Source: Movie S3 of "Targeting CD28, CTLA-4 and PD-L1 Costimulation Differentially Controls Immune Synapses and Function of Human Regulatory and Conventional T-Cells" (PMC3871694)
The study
The authors film human T cell clones meeting antigen-presenting cells (APCs) in vitro, and use blocking antibodies to ask what CD28, CTLA-4 and PD-L1, which bind CD80/86, do to contacts, movement and calcium signals in effector T cells (Teff) and regulatory T cells.

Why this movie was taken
It is the double-blockade condition for Teff, to compare with untreated and CD28-blocked Teff. An allospecific CD4+ Teff clone is loaded with the calcium dye Fura-2 AM and mixed with unstained allogeneic EBV-transformed B lymphoblastoid cells (the APCs), with FR104 (anti-CD28) plus 147.1 (anti-CTLA-4), each 10 µg/ml. In the display, dye-loaded Teff are green at low calcium and turn red when calcium rises; APCs are seen only in bright field. Single panel, poly-L-lysine-coated chamber, 37°C, one image every 15 s, about 25 min in total. No scale given.

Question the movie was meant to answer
With CD28 and CTLA-4 both blocked, how do Teff move, do they contact APCs and for how long, and does their calcium change?

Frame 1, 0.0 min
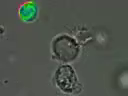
This system pairs an allospecific CD4+ Teff with B lymphoblastoid APCs bearing the foreign MHC class II its receptor recognises. Normally a crawling T cell probes an APC; TCR engagement activates PLCγ1, IP3 empties the ER calcium store, and Orai channels open to sustain the rise. High calcium helps the T cell stop and hold the contact. CD80/86 on the APC tune this through CD28, which strengthens signalling, and CTLA-4, which binds them more tightly and in other work can oppose the stop signal. With CD28 alone blocked, CD80/86 can still engage CTLA-4; blocking both asks whether TCR and adhesion molecules then suffice for lasting contact and a calcium response.

At the start the Teff is resting and unengaged: the one dye-loaded cell is round, without an obvious leading edge, separated from the APCs by more than its own diameter, and its Fura-2 signal reads mostly low calcium. The thin high-ratio rim on one side is probably an edge or registration effect, not local calcium entry. The large unstained cell, presumably an APC, extends processes from one side, away from the T cell. The granular, blebbed unstained cell beside it may be a stressed APC. One frame cannot show whether the Teff is migrating.

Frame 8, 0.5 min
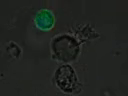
The Teff is being brought toward the large APC, probably by fluid drift while it settles rather than by crawling. It stays round, with no leading edge or uropod, yet covers about its own diameter in half a minute, which is fast for an unpolarised T cell. A small unstained body nearby drifts in broadly the same direction, while the attached APCs hold still. Both movers slow in the second half, as if nearing the poly-L-lysine surface. The gap to the APC falls to roughly half a T cell diameter, but no contact is visible, so the TCR has nothing to engage yet.

Calcium accordingly stays low. The high-ratio rim lay on the trailing side and fades as the cell slows, which supports motion between the two Fura-2 exposures as its cause; the whole field also dims, so the weaker signal is not a calcium change.

The APC's processes now form a broader fan, consistent with actin-driven ruffling, though a focus shift may contribute.

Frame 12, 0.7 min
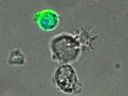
The Teff has probably gained a first foothold on the poly-L-lysine and is starting to lose its round symmetry. A small protrusion now projects from the side facing away from the APC. It could be an early uropod, a ruffle, a bleb or a tether to the surface, and one frame cannot tell these apart. The cell shifts only about a sixth of its diameter, sideways, while the small unstained bodies nearby keep drifting in another direction. It is therefore no longer simply carried with them, although this is not yet clear crawling.

The gap to the APC narrows slightly but stays open, so no TCR contact is visible and calcium remains low throughout the cell body. The brighter dye signal rises with the whole field, and the faint high-ratio trace at the rim again fits an edge effect.

The APC's processes now resolve as fine spikes radiating from a small lobe, more like filopodia than the broad ruffle suggested earlier; sharper focus probably contributes.

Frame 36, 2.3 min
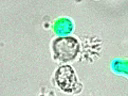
The Teff makes its first contact with the APC, touching by about 1.4 min, but the encounter has not yet produced a sustained calcium response or spreading. It closes the gap within half a minute, then slides around the APC surface by about half its own diameter, staying round and touching over a narrow face. This is probably loose adhesion rather than a mature synapse.

The Fura-2 ratio rises near 1.0 min, just before contact is clear, stays high into the touch and returns to low within about half a minute. It rises through the centre of the cell and in the half facing the APC as well, though most strongly on the far side. Faster drift at the start gave only a thin rim, so motion between exposures is not enough to explain it and a brief calcium rise is likely. Its trigger is not visible: an unresolved touch by a fine process, landing on the poly-L-lysine or a spontaneous flicker are all possible. The earlier protrusion did not mature into a uropod, so the foothold I suggested looks doubtful.

A second Teff, elongated and mostly low in calcium, moves narrow end first, roughly with the drifting bodies, so it is probably carried. The APC's spiky fan swings along its margin away from the bound Teff, suggesting active remodelling.

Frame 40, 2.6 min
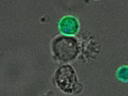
The Teff keeps its hold on the APC but has not stopped on it, so the contact still looks like loose adhesion rather than a stable synapse. In 15 s it slides along the APC surface by roughly a quarter of its own diameter, toward the APC's spiky side, and stays round with no leading edge or uropod. A dark mark inside the cell keeps its orientation, so the contact is slipping rather than rolling. Residual flow could push it as well as active movement, although nearby small bodies move in different directions. The touching face may be slightly flatter, but overlapping bright halos make early spreading uncertain.

Calcium stays low across the cell body; the dimmer signal follows the whole field. TCR engagement is therefore either absent or still too weak to show a calcium response here, and the effect of the blockade cannot be judged yet.

The second Teff now presents a rounded end instead of a narrow one. It may have rounded up or simply turned, as part of it lies out of view. The APC's spikes remain extended.

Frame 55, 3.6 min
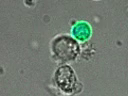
The Teff changes from slipping to rolling over the APC, and does not form a stable synapse. Until 2.8 min its internal marks keep their orientation as it slides; then they turn through roughly a quarter turn as it travels about half its diameter toward the spiky lobe. That is at least the rotation that rolling along the APC surface requires. Bonds probably form at the front of the contact while others break behind, leaving adhesion that holds but does not anchor. Fluid may supply the push, as the departing second Teff and a small nearby body move broadly the same way. Most travel is done by 3.3 min, then the cell slows at the base of the lobe while still round and unpolarised.

Calcium stays low in the cell body after about two minutes of contact; the brief trailing-rim signal fits motion. TCR triggering is not evident, and the blockade's role remains open.

The APC's spiky fan becomes smaller and ruffle-like folds appear at its base, suggesting partial retraction or folding, though a focus change may contribute.

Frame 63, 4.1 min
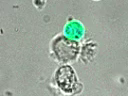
The Teff reverses course and settles closer onto the APC, so its own adhesion and cytoskeleton, or pulling by the APC, now explain its motion better than fluid push. It backtracks about a third of its diameter away from the spiky lobe in two similar steps, while the second dye-free-looking cell at the edge and a nearby small body drift in other directions. Its centre moves nearer the APC's centre, and the touching face looks broader and flatter. Growing integrin-ICAM adhesion could do this, although the Teff may simply be climbing over the APC. A small body beside it swings one way and then the other, which does not fit steady rolling.

Calcium remains low through the cell body; the faint high-ratio trace at the contact is too small to count as a response. If adhesion is tightening, it is doing so without visible TCR-driven calcium. Blockade need not be the cause.

The APC's spikes fan out again, so the earlier shrinkage was not lasting retraction; focus may contribute.

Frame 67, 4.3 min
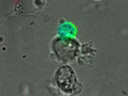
The Teff begins to ride over or under the APC's edge, so the two cells now overlap rather than only touch. In one 15 s step it moves about a third of its diameter farther from the spiky lobe and its centre comes closer to the APC's centre, while its main dye signal stays a round disc of nearly unchanged size. Dim dye also reaches past that disc into the APC outline. This could be a thin actin-driven protrusion, or the cell's underside seen through the APC, or blur from movement, so it is not yet proof of synaptic spreading. The small body on its far side travels part of the way with it. The Teff is therefore held but not stopped.

Calcium stays low, including in the dim extension; the uneven signal across the cell fits motion between exposures.

A granular body enters beyond the Teff beside fine strands that may not belong to it. A high-ratio patch at its edge may be another Teff with raised calcium, or a dying dye-loaded cell. The APC's spikes remain extended.

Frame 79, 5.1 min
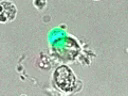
The Teff climbs farther over or under the APC, and now overlaps it by nearly half its own diameter. Its centre comes steadily nearer the APC's centre while it travels around the margin, away from the spiky lobe. The brightly stained cell remains close to a one-diameter disc, so most of the dye inside the APC outline is the cell body itself rather than a spreading synapse. A fainter tail does point deeper into the APC in successive steps and is longest now. It may be a real thin protrusion, though the much brighter field exaggerates it. LFA-1/ICAM-1 and CD2 could provide this grip without CD28.

Calcium stays low in body and tail after more than three minutes of contact, which fits scanning adhesion rather than a triggered synapse.

The small body that had followed the Teff is left behind as it moves on, so it was not firmly bound. The granular high-ratio cell drifts in beside the APC; its fragmented look and offset, diffuse signal suggest a dying cell rather than an activated Teff.

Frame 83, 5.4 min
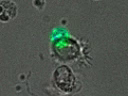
The Teff keeps its broad overlap with the APC and has become round again, so it is lying partly over or under its partner rather than spreading on it. The dye inside the APC outline ends about a third of the way across and forms, with the part outside, one disc about a cell diameter wide; the APC's dark margin crossing it makes it look like a separate lobe. The faint tail seen at 5.1 min is gone in this dimmer field, so it was either retracted or largely a brightness effect. The body shifts by roughly an eighth of its diameter back toward the spiky side, too little to call a new direction.

Calcium stays low throughout the cell, so wider overlap has still not produced a visible TCR response. The granular high-ratio cell is gone from beside the APC within 15 s, showing it never bound firmly. The APC holds its place, its spikes still extended.

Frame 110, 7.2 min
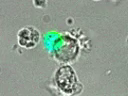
The Teff keeps a stable grip on the APC for over a minute, then shifts around it without letting go. Until about 6.7 min it wanders by only about a fifth of its diameter, still round and partly overlapping its partner, so it can stay here without raised calcium, probably through adhesion molecules such as LFA-1 and CD2. By 7.2 min it has moved about half its diameter farther from the spiky side, still overlapping the APC's margin.

The APC's fan swings in the same sense, so the pair may have turned together. Alternatively, the Teff may have crawled, since the fan also swung during the pause without moving it.

Calcium stays low nearly six minutes into contact, even as the whole field brightens. The adhesion therefore still has no visible calcium response, whether because the TCR is weakly engaged or because of the blockade.

A round, vacuolated, dye-free cell drifts in beside the Teff but does not clearly touch it. It could be another APC or a dying cell.

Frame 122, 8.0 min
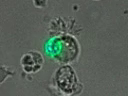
The Teff keeps its grip and draws further over the APC's margin, still without a calcium response. Its centre moves about a seventh of its diameter nearer the APC's centre, and its round dye signal remains distinct across the overlap. Tightening LFA-1/ICAM-1 or CD2 adhesion could do this, though the Teff may simply be climbing over or under its partner.

The APC's spiky fan swings about 50° around its margin, fastest at first, while the Teff moves only about 20-25° in the same sense. The fan therefore closes on the Teff, and my suggestion that the pair turns as one unit does not hold here. The APC is probably rotating beneath a slipping Teff, or rebuilding its actin-based processes nearer the contact.

Calcium stays low more than six minutes into contact; the dimmer signal follows the field. Holding on thus still does not report TCR triggering, and the blockade's part remains unresolved.

The vacuolated cell drifts past without clear contact, so it is not competing for the Teff.

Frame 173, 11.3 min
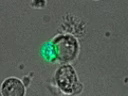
The Teff loosens its overlap with the APC but does not let go. Its centre edges back by roughly a sixth of its diameter, most clearly by 10.2 min, and the part of it lying across the APC's margin narrows from a broad band to a thin crescent. The closer approach I described at 8.0 min therefore did not lead to lasting spreading. The Teff stays round as it moves, so it has probably rolled or slipped partly off its partner while bonds such as LFA-1/ICAM-1 and CD2 still hold the pair. Calcium stays low about ten minutes into contact, so prolonged adhesion here still comes without a visible TCR response.

The APC's fan collapses to a narrow tuft and spreads again within about a minute, ending farther from the Teff. This favours actin remodelling over simple rotation and shows no lasting orientation toward the contact.

The vacuolated cell drifts by just below the Teff near 8.5 min without stopping. A dye-free cell, probably another APC, sends a constricted, ruffled extension toward the Teff, then retreats and appears rounded. This shape change suggests active crawling, but it never clearly touches the Teff.

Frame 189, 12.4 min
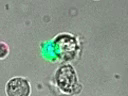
The APC pulls in most of its spiky fan while the Teff keeps its hold, so APC remodelling and Teff adhesion are again uncoupled. The fan first breaks into fewer, thicker folds, shortens sharply by 11.8 min, and is then reduced to faint stubs on the side opposite the Teff. The granular cell below looks unchanged, so a focus shift alone is unlikely; actin disassembly or retraction is more plausible. The APC also becomes rounder and coarsely vesicular inside, which might be vesicle traffic or early stress.

The Teff barely moves, but its free side becomes angular, with short projections whose positions change. These are probably filopodia or small ruffles, showing an active cortex without a clear leading edge. It still overlaps the APC's margin, so the loosening at 11.3 min did not lead to detachment. Calcium stays low about eleven minutes into contact.

A round cell drifting in has a high-ratio rim but little dye inside. It could be a Teff with raised calcium or a dye-leaking dying cell, and motion between exposures may contribute.

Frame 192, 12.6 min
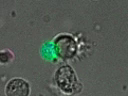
The APC has its spiky fan out again while the Teff stays put, so the loss I described at 12.4 min was not lasting retraction. Within 15 s, folds and spikes reach roughly half an APC diameter beyond its margin, on the side away from the Teff. Building all of that anew from actin so quickly seems unlikely; the APC more probably rocked or unfolded existing processes back into view. Its interior also looks smoother, with one bright inclusion, which weakens my suggestion of stress or vesicle traffic.

The Teff holds its position and becomes rounder as its short free-side projections disappear. They were probably transient ruffles rather than the start of polarity. A narrow crescent still overlaps the APC, so adhesion continues without further spreading, and calcium stays low.

The nearly dye-free round cell drifts closer to the Teff without touching it. Its high-ratio crescent lies on the leading side, more consistent with movement between exposures or a leaking cell than with activation.

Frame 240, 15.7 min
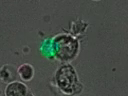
The Teff stays tethered to the APC but does not form a lasting synapse. It shifts outward by about a fifth of its diameter, and by 13.6 min overlap gives way to a narrow touching face; after 14.1 min it draws back across the margin. The round, sharply rimmed outline at that moment suggests it lifted or rolled to another level, or focus changed. Adhesion bonds probably loosen and re-form without breaking entirely. Calcium stays low about 13 minutes into contact, so neither separation nor renewed overlap brings a visible TCR response.

The APC's fan swings roughly 60° toward the Teff's side, mostly after 14 min, and narrows to a tuft on a constricted base. The Teff does not follow, so they are not turning as a pair.

The high-ratio round cell turns past a half turn while passing over another dye-free cell, apparently touching it near 13.6 min, consistent with rolling. Its crescent turns with it, correcting my motion-between-exposures explanation: this is probably a high-calcium cytoplasmic cap beside a dark, condensed body, more suggestive of a dying Teff than an activated one.

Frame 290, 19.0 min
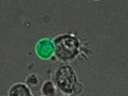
The Teff stays attached but loosens again to a narrow contact, so about 17 minutes of touching have not matured into a stable synapse. Its overlap with the APC is mostly lost, leaving a small touching face as its centre ends about a fifth of its diameter farther out. Near 18.3 min it also swings about a third of its diameter around the APC, and is nearly back within 15 s. A small body at the junction stays by the APC during this swing, so the Teff is probably pivoting on a few LFA-1/ICAM-1 or CD2 bonds, pushed by fluid or weakly motile. It remains round and low in calcium, without visible TCR triggering; the blockade's role is still unproven.

The APC's tuft opens into a broad fan, then by 19.0 min spikes remain mainly opposite the Teff, so its earlier approach was not lasting orientation toward the contact.

The high-ratio cell turns further and briefly bulges at its cap, but a dye-free neighbour travels the same way, favouring drift over crawling. Its weakening signal fits a leaking, dying cell, though focus may contribute.

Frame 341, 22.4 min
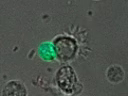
The Teff regains a broad grip on the APC, then partly relaxes it, so the contact is still being remade rather than maturing into a synapse. After holding still to 19.6 min, it moves in and around the APC quickly: by 20.7 min its dye reaches about a third of the way across. The overlap then shrinks to a crescent, though the Teff's centre ends about a fifth of its diameter closer than at 19.0 min. Its sharp rim and smooth interior give way to a coarser look while its round outline keeps its size, so it probably sank or rolled to another level against its partner. The granular APC below leans over and rights itself by 20.3 min, just as the Teff moves in, so a mechanical push on the group may contribute. Calcium stays low after about 21 minutes of contact, with no visible TCR response even during the widest overlap.

The APC's spikes shorten, then spread by 21.8 min into a broad fan on the side away from the Teff as its body rounds up, consistent with actin remodelling, though focus may contribute.

The dying high-ratio cell drifts out of view, and ragged high-ratio fragments pass later, probably dye-loaded debris. Dark rod-like bodies about a third of a Teff diameter long, perhaps bacteria or debris, tumble past and beside the Teff without changing its calcium.

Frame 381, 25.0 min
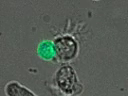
The Teff ends the movie still tethered to the APC, but it is rocking on the contact rather than anchoring in a stable synapse. Near 23.2 min it swings about a fifth of its diameter around the APC and keeps only a narrow touching face. It regains a broader overlap by 24.1 min, then loosens again. Each loosening comes with a smooth interior and rounder outline, supporting my view that it rolls or tilts between levels on a few adhesion bonds. The APC's fan swings in the opposite rotational sense, toward and then away from the Teff, so the pair is not turning as one unit.

Calcium stays low after roughly 23 minutes of contact. With CD28 and CTLA-4 blocked, this Teff therefore sustained adhesion without a visible lasting calcium response. Loss of CTLA-4's anti-stop effect could help it stay, and loss of CD28 could weaken signalling, but one cell without the untreated and CD28-blocked comparisons cannot show either.

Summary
A Teff normally stops on an APC when TCR engagement releases ER calcium and opens Orai channels, while LFA-1/ICAM-1 and CD2 hold the pair. CD80/86 tune this through CD28 and CTLA-4, both blocked here. The round, low-calcium Teff was probably carried toward the APC (0-0.7 min). A brief high-ratio signal near 1.0 min spread through the cell body, just before clear contact at about 1.4 min, and faded within about half a minute. It was probably a real calcium rise, but its trigger is not visible. The Teff then slid along the APC (to 2.8 min), rolled (to 3.6 min), reversed, and moved around to the APC's other side (4-8 min). There its dye overlapped the APC's margin, but it stayed a round disc of about one cell diameter, so it mostly lay over or under its partner rather than spreading on it. From about 11 min the overlap repeatedly narrowed and widened, without visible detachment to 25.0 min. Calcium stayed low after the first brief rise, so adhesion persisted without a visible sustained TCR response. The Teff never kept a leading edge and uropod. The APC's spiky fan moved and reshaped throughout, largely independently of the Teff.

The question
Partly answered. The Teff contacts an APC by about 1.4 min and stays with it for about 23 minutes, until the movie ends, so the true contact time is longer. It remains mobile on the APC: it slips and rolls (2.3-3.6 min), overlaps the margin (5.4 min), then rocks on one side (12.6 and 25.0 min), showing little sign of polarised crawling. Calcium is low in all these frames; the only clear rise is the brief one near 1.0 min. In the study's untreated movie (S1), the Teff crawls to an APC, stays, and shows repeated strong calcium bursts, in about a third of images. In the CD28-blocked movie (S2), the filmed Teff keeps changing shape and moving between cells, without a comparable rise. This doubly blocked Teff therefore resembles the untreated one in staying, and the CD28-blocked one in its low calcium. CTLA-4 can oppose the stop signal in other work (PMC6277866), so its blockade could favour staying. One movie per condition cannot show that the blockade caused either; a cell already dull to antigen or drifting onto its partner would look similar. That needs many cells.

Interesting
1. The Teff holds on while slipping, rolling, pivoting and changing its overlap, without a sustained calcium rise. This could be TCR-independent adhesion through LFA-1 or CD2. I am confident of the persistence, not the molecules. Test with blocking antibodies, non-allogeneic APCs and gentle flow; add ionomycin at the end to confirm that the dye in this cell can report a sustained rise.

2. The APC's fan swings, shrinks and reopens without lasting orientation to the Teff. It could be a B-cell actin protrusion that scans its surroundings, or existing processes that rock in and out of focus. I am confident it moves, unsure how. Test with LifeAct-labelled APCs in 3D, with and without Teff or an Arp2/3 inhibitor.

3. The drifting cell with a high-ratio cap beside a dark body (12.6 min) may be a dying Teff, a caution for automated calcium scoring. My confidence is moderate. Test with annexin V and a membrane-impermeant DNA dye during imaging.

